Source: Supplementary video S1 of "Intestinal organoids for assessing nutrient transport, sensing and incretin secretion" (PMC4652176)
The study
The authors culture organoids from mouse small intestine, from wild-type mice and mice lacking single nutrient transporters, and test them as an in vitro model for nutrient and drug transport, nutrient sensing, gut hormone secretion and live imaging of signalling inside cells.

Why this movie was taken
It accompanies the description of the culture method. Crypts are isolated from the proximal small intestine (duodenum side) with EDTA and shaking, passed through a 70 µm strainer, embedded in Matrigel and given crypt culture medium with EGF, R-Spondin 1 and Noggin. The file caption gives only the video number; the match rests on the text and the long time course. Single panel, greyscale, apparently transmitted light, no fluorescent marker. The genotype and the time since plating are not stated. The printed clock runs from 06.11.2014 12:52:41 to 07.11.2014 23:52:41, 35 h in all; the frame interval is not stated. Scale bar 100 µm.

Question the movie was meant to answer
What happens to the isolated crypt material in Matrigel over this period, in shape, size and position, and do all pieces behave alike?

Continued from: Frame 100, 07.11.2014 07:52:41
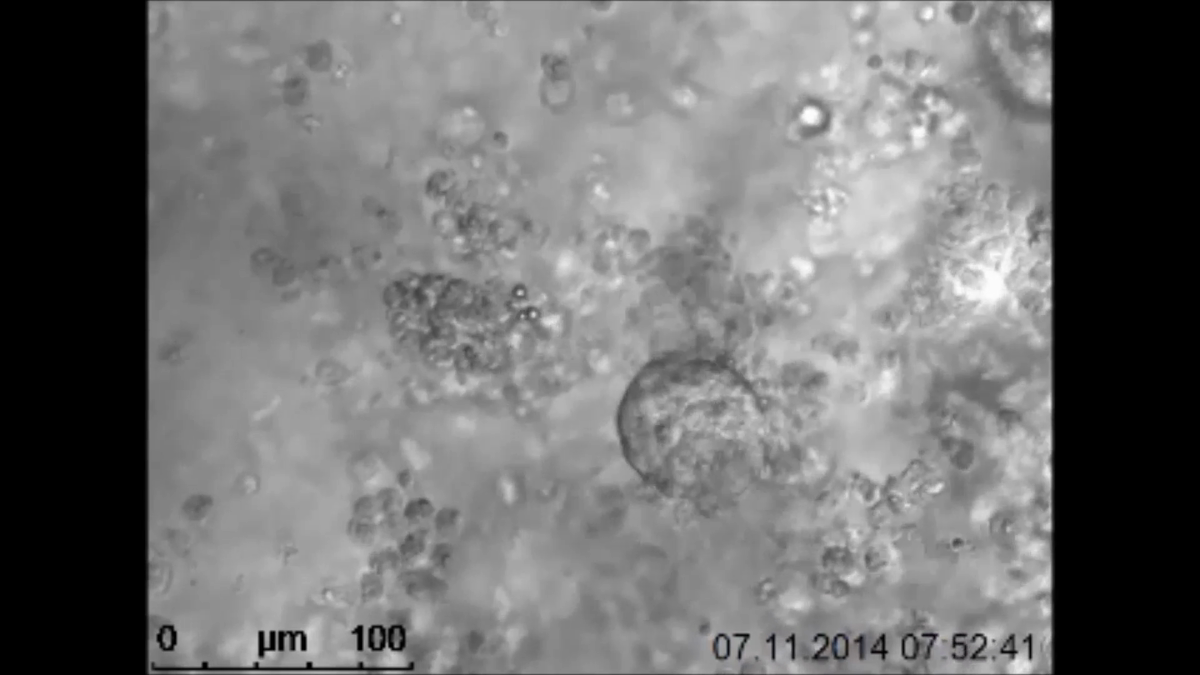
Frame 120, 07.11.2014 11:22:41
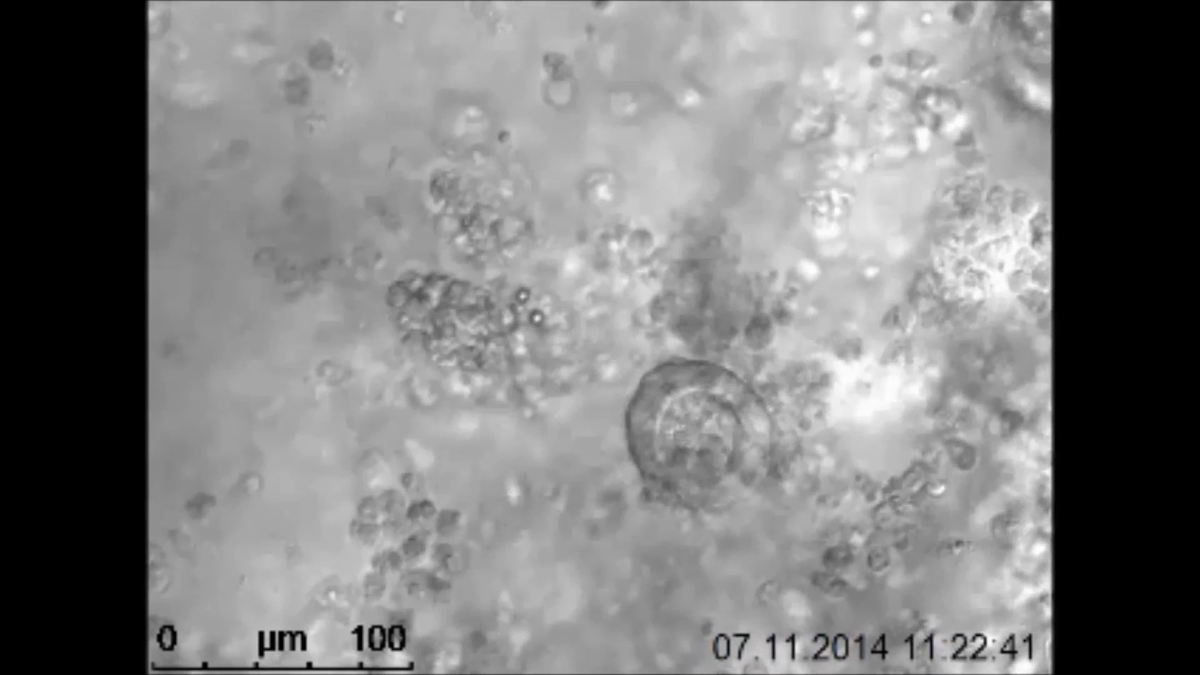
The lower crypt's epithelium now reads as a hollow cyst: one layer of cells around a lumen. A pale band separates from the granular interior under the apex around 09:22. A curved inner boundary follows by 10:22, and by 11:22 it is a nearly complete ring about 33 µm across inside a wall 10–12 µm thick, which suits columnar cells. In other epithelial cysts, cells turn their apical faces inward and pump ions and water into the space between them, and that is probably at work here. The granular contents may be shed, dying cells.

The outer diameter stays near 56–58 µm, so this is internal organisation rather than swelling, and my suggestion of growth at 07:52 is not supported. A plane moving toward the equator could reveal an existing lumen, although the left-hand aggregate stays similarly sharp.

The right flank now has a smooth arc with granular cells outside it, so the dissolving edge at 07:52 was probably focal or overlying cells. The lower margin remains ragged. The left-hand aggregate still has no enclosing sheet, and the upper-right cyst has blurred.

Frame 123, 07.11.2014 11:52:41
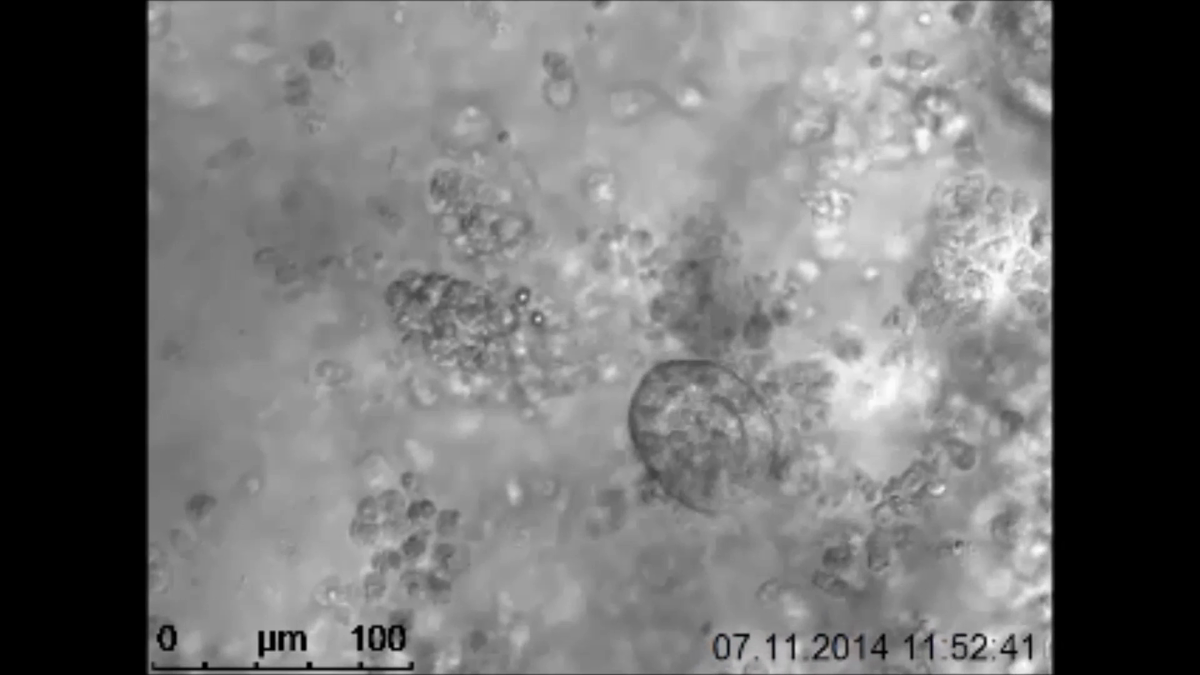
The lower crypt's epithelium has changed its internal arrangement within 30 min without gaining size. The inner boundary, a nearly complete ring before, now survives only as an arc along the right flank, still roughly 10–12 µm inside the outer edge. On the opposite side, granular texture reaches the outline. Division could not replace a wall this fast. The body has more probably tilted or rolled in the gel, so we see partly through its near wall; the left-hand aggregate stays similarly sharp, which argues against a simple field-wide focus change. Partial lumen collapse through leakage or contraction is also possible, although the outer width remains near 58 µm. The cyst reading still stands, but the lumen's size and central position are uncertain.

The lower-left margin is now a smooth, thin edge running to the bottom, so the raggedness I noted at 11:22 was probably overlying material or a focal effect. The apex has flattened slightly. The loose round cells and left-hand aggregate still form no enclosing sheet.

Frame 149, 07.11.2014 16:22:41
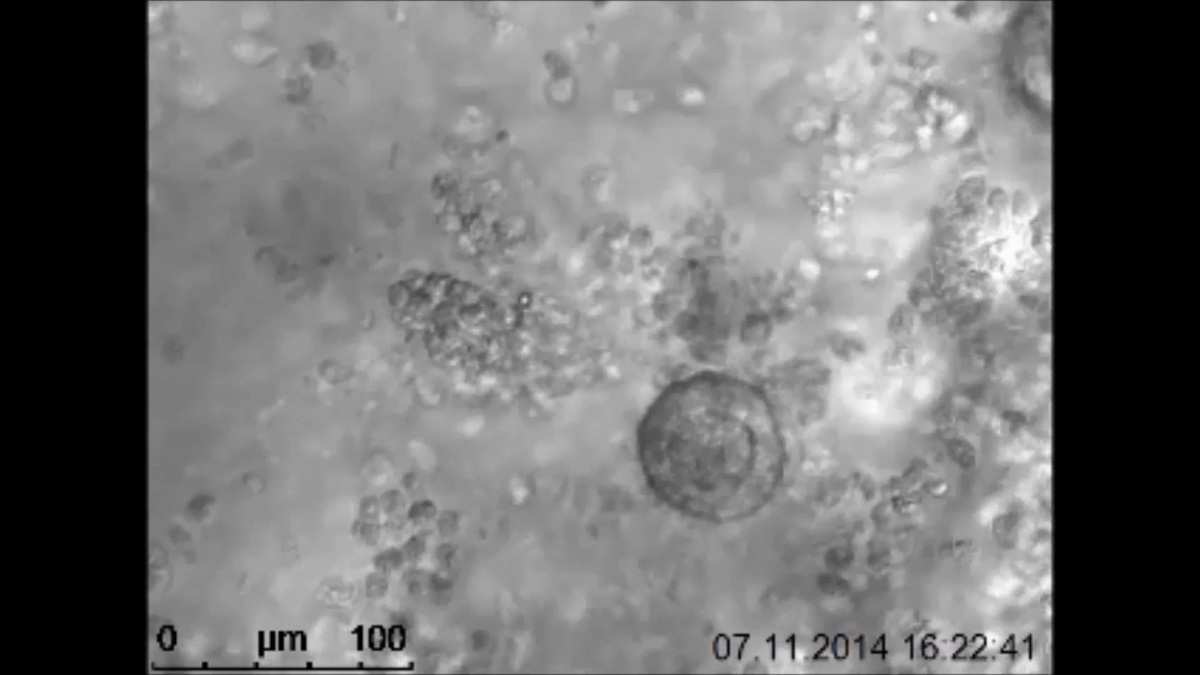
The lower crypt's epithelium has settled into a clear cyst form: a nearly circular wall about 11 µm thick around a granular centre roughly 33 µm across, consistent with one columnar layer around a lumen holding shed cells. The inner boundary reappears as an upper arc by 12:22, making the lumen collapse I suggested at 11:52 unlikely; tilting and focus remain possible.

The outer sheet first looks lopsided, with a dark knob at its lower left at 12:22 and 12:52, where a granular clump has clung since the early morning. The knob has faded by 13:22, with the field in the same focal plane, and only a smooth edge remains by 14:52, so attached debris has probably come off or been carried round out of view. Granular cells just outside the right flank come and go as the focus alternates between two planes, still showing at 14:52 and 15:52, so they persist rather than clear. The body evens from about 1.16 times longer than wide at 12:22 to 1.08 by 15:22, as continuous junctional tension or lumen pressure would favour. The diameter remains 56–58 µm: no net swelling and no crypt bud yet.

The upper-right piece keeps its thick, smooth rim, although mostly out of view. The left-hand aggregate still forms no enclosing epithelium, so only some pieces have organised.

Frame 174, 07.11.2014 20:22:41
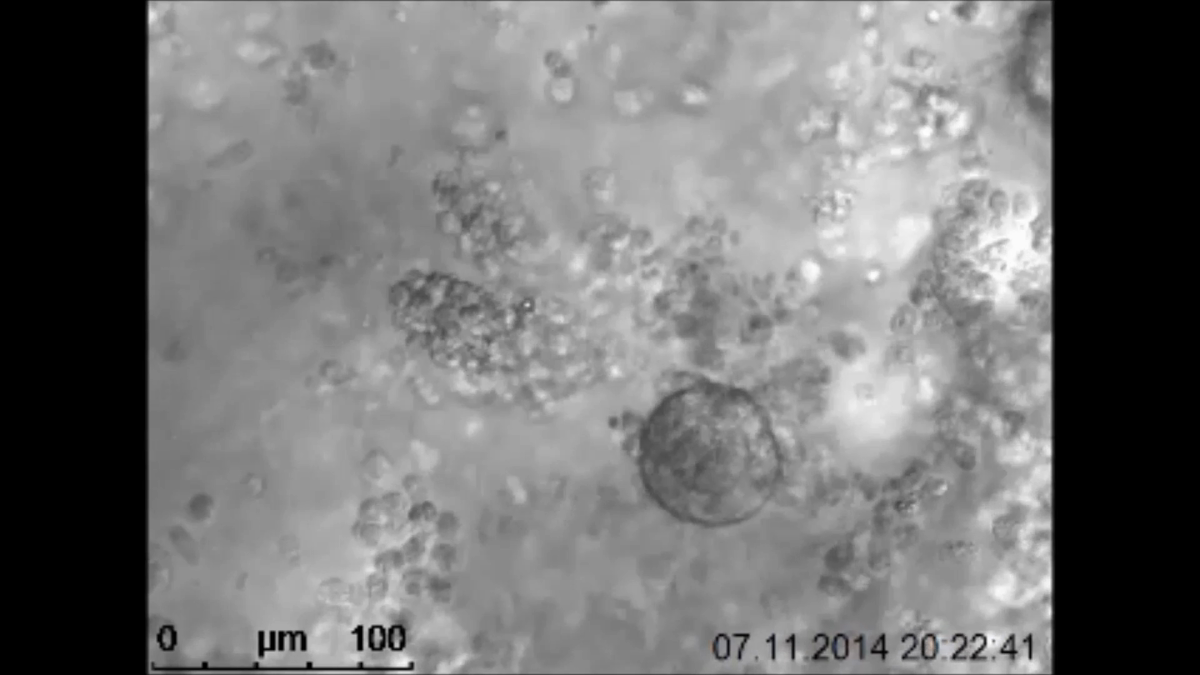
The lower crypt's epithelium keeps its closed cyst form for most of this interval, then probably expels material between 18:52 and 20:22. Its smooth, round outline holds until 18:52. At 19:22 a dark knob roughly 10 µm across protrudes from the upper left flank; it is larger at 19:52, when the apex also looks flattened and uneven, and by 20:22 small granular clumps lie in its place outside a smooth edge. The flank was clear at 16:52 and 18:52 in the two focal planes in which the knob then appears, so focus alone does not explain it. This would suit a dying cell being extruded and breaking up while its neighbours close beneath it, or luminal debris escaping through a brief gap. Rolling that carries attached debris into view is less likely within the image plane, because the internal texture turns by only about 5° or less while the body shifts about 2 µm, but tilting out of that plane remains possible. The diameter stays near 55 µm, so a major rupture with collapse is unlikely.

The inner ring gives way to a mottled interior by 17:22, when the focal plane changes, so this is not evidence of lumen loss. There is still no bud or net growth. The left-hand aggregate remains without an epithelial wall, and the upper-right piece keeps its thick rim.

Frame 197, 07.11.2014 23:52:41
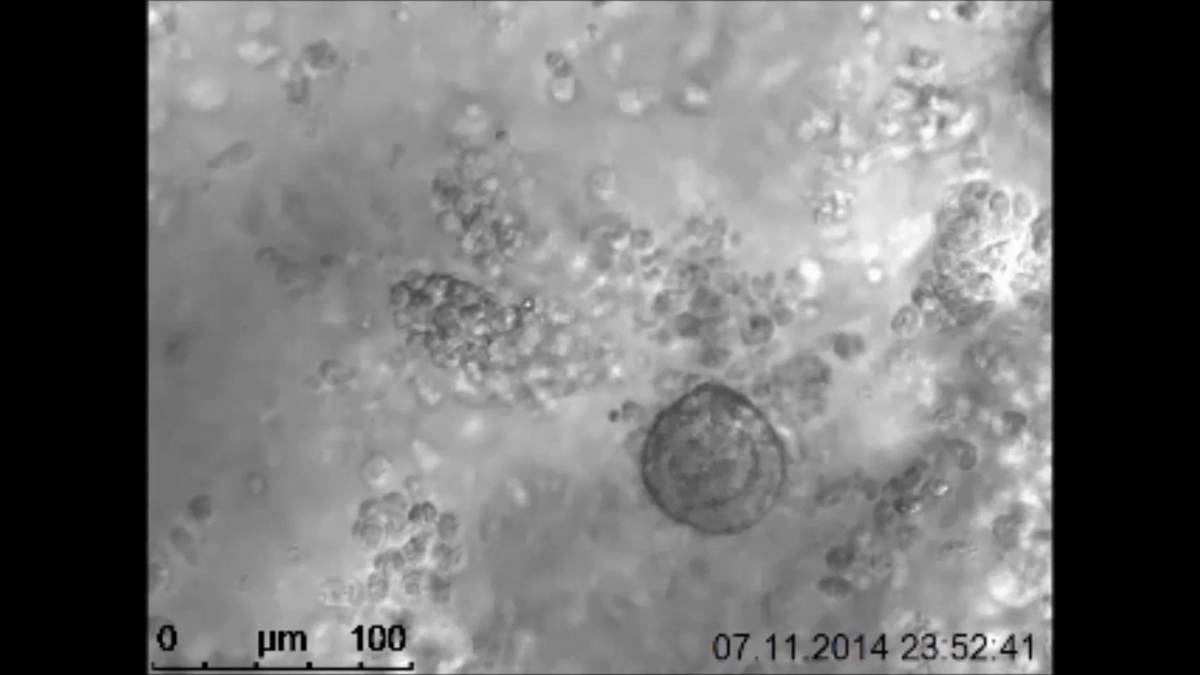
The lower crypt's epithelium stays a closed cyst and reshapes its apex, with no net growth. The flattened top seen at 20:22 rises into a blunt peak with angular shoulders, mostly by 21:52, and keeps that form to the end. Uneven junctional tension or slight rolling could cause this. An early crypt bud is possible, but the peak is too shallow to call one. The diameter remains about 55–58 µm, so any cell division has been balanced by loss or compaction.

Granular clumps remain beside the upper left flank, outside a smooth, unbroken edge, so whatever happened there left no lasting breach. Inner arcs sharpen again along the right and lower sides, about 10 µm inside the outline, supporting a columnar wall around a lumen with shed cells.

Over 35 h this crypt changed from an open fragment into a compact cyst. The upper-right piece, now barely in view, keeps its thick rim, while the left-hand aggregate never formed an enclosing epithelium. Intact cell contacts probably decide which pieces organise.

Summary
An intact crypt carries its own stem-cell niche, and its junction-linked cells can close a torn edge when Matrigel and niche factors replace the tissue around them. The lower crypt starts as an open, U-shaped fragment (06.11, 12:52). It changes shape within hours, faster than division could allow, so contraction probably dominates: its outline shrinks from about 60 by 75 µm at 15:22 to about 50 by 60 µm by 21:52. A taut, nearly continuous edge surrounds it by 17:22, and its lower end looks closed by 00:22 on 07.11. It stays about 1.3 times longer than wide until 05:52 and becomes almost circular by 15:22. A wall about 10–12 µm thick around a granular centre becomes clear near 11:22 and again by 16:22, consistent with columnar cells around a lumen holding shed cells. A knob forms on its upper flank at 19:22 and is replaced by granular clumps by 20:22, but the cyst ends closed, with a blunt apex, at 23:52. Its width stays near 55–58 µm from mid-morning on. The upper-right piece shows a rim and bright centre by 17:22, clearest at 00:52. The left-hand aggregate never encloses itself. Focus changes limit the exact timing of closure and lumen formation.

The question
The movie answers partly. Pieces do not behave alike: one crypt changes from an elongated open pocket into a round cyst (12:52, 17:22, 15:22 next day, 23:52), a second appears cystic, and the left-hand aggregate and a cobbled cluster at the right edge remain rounded cells without an enclosing sheet. The middle oval looks cohesive at 12:52, but is a loose spray of clumps by about 16:22 and only loose cells at 23:52, so it probably fell apart. The lower crypt becomes smaller and more compact, without a definite bud. Its centre moves nearly 30 µm toward the middle oval's remains by 08:22, partly because its free end retracts, then about 13 µm back. Few pieces, focus drift, partial views and no labels leave viability, division, the lumen and the cause of the different fates unproven.

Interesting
1. The lower cyst shifts about 10 µm between 11:52 and 23:52 while surrounding cell clusters move 2 µm or less, so bulk gel drift does not explain it. Its inner ring also rearranges within 30 min at 11:52. At about 1 µm/h this is far slower than the 10–20 µm/h of the minority of chick intestinal organoids that migrate through Matrigel, where most others rotate (PMC6514079). Between closely spaced views in the same focal plane, its texture turns only about 5° or less after 12:22, so steady spinning in the image plane is unlikely. Crawling, tilting or local gel recoil remain possible; confidence in active movement is low to moderate. Nuclear labels, matrix beads and myosin inhibition would test it.

2. The crypt organises while its outline shrinks by roughly a quarter to a third (15:22 to 21:52) and then hardly grows. Division may be delayed or balanced by shedding and compaction. I am confident about the lack of widening after mid-morning, less so about the early loss, which tilting could exaggerate, and not about its cause. EdU, cleaved caspase-3 and volume imaging would separate these.

3. The loose cell group at lower left keeps nearly the same arrangement from 11:52 to 23:52. These cells may be dead and trapped in gel, with no phagocytes to clear them, or alive but quiescent. Confidence is moderate that they are inactive, low that they are dead. Viability dyes would decide, and adding a ROCK inhibitor at plating would test for anoikis.

